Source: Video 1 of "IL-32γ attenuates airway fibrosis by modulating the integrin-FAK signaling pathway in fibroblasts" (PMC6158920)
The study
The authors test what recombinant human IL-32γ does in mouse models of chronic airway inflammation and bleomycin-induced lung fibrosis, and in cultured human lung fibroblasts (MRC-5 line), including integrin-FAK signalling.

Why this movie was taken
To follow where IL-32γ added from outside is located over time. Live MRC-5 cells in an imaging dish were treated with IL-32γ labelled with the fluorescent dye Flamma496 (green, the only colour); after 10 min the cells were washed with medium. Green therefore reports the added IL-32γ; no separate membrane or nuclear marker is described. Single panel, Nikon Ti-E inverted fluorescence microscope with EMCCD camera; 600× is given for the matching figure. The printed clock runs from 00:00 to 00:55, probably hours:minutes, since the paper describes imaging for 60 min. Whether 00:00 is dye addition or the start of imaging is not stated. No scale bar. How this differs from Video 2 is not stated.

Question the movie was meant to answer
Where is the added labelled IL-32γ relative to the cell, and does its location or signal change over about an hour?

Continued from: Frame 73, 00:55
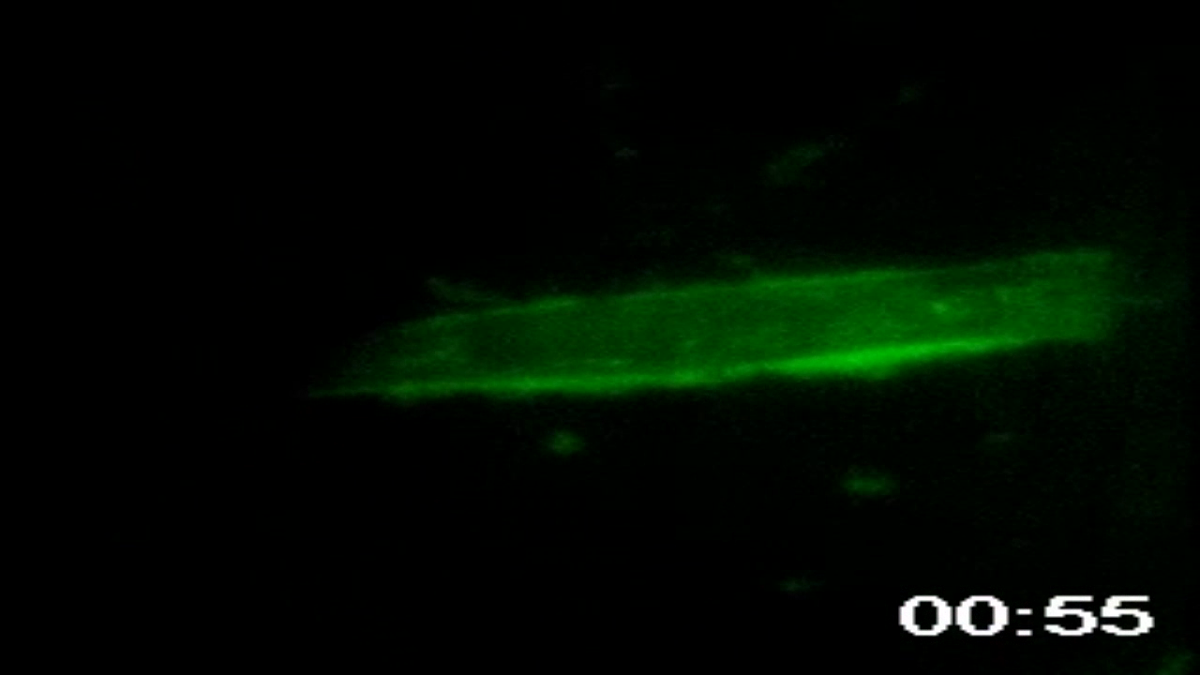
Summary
An MRC-5 fibroblast is a contractile cell that grips its surroundings through integrins, and other work reports that some IL-32 isoforms bind integrins αVβ3 and αVβ6 [PMC10203490]. At 00:00, added IL-32γ already marks both long margins and a bright flank patch, as expected if it is held at or near the plasma membrane. The lower margin and flank keep this label to 00:55, while the upper margin loses about half of its signal. No perinuclear pool forms.

Meanwhile the cell moves. From the first minutes it shifts toward its broad end, which gains ground mainly before about 00:32, while the tapered end draws in through most of the hour and its tip holds only after about 00:46. Beyond debris drift, the broad end advances by about 6% of cell length and the tapered tip by about 11%, with more at the sloping edge behind it, so the cell also shortens slightly. This is probably actomyosin pulling on weakening rear adhesions. From about 00:18 the point of the upper bump stays fixed while the margin slides away, as a retraction fibre would. The flank process separated by about 00:28 without changing pace much, and probably was, or became, an independent body.

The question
The movie answers this partly. Added IL-32γ stays associated with the cell at 00:00, 00:11, 00:32, 00:46 and 00:55, and shows no bulk move inward, which favours surface retention. The signal does change: after holding steady to about 00:11, it falls by about a third across the mid-body and a fifth near the flank. Immobile labelled debris also dims, mostly after 00:32, so bleaching can account for part of this. Focus, ligand release or degradation could contribute. The weaker contrast between upper margin and body leaves room for limited uptake. In the companion video a second fibroblast also stays labelled for an hour, with part of its rim losing contrast and no clear perinuclear cluster. Without a membrane marker, z-sections or unbound-dye control, neither surface versus interior nor the receptor can be settled, nor what happened before imaging.

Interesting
First, the brightest spot travels toward the broad end about three times as far as nearby debris (00:00 to 00:55), roughly with the advancing end, mostly before 00:27. Bound ligand may simply ride with the cell body or cortex, while label on the anchored bump stays behind. In other migrating cells, retraction fibres are left at the trailing edge [PMC11081009]. I am fairly sure of the movement, unsure of the cause. Labelled actin and paxillin, with a myosin inhibitor, would test it.

Second, the label becomes more one-sided. The upper margin loses about a quarter of its signal between 00:00 and 00:25, before debris dims and without its edge blurring, so neither bleaching nor simple defocus explains this well. The margin could be flattening as it slides past the bump, the cell could be tilting, or ligand could be leaving that side; confidence in the cause is low. Confocal stacks with a membrane dye and integrin staining, plus integrin blocking, would separate these.

Third, bodies outside the cell also carry label, one ring-shaped (00:00, 00:11). They could be vesicles or cell fragments binding IL-32γ at their surface, but defocus or dye aggregates could look alike; confidence is low. Dye-only and labelled-control-protein treatments, with membrane staining, would help.

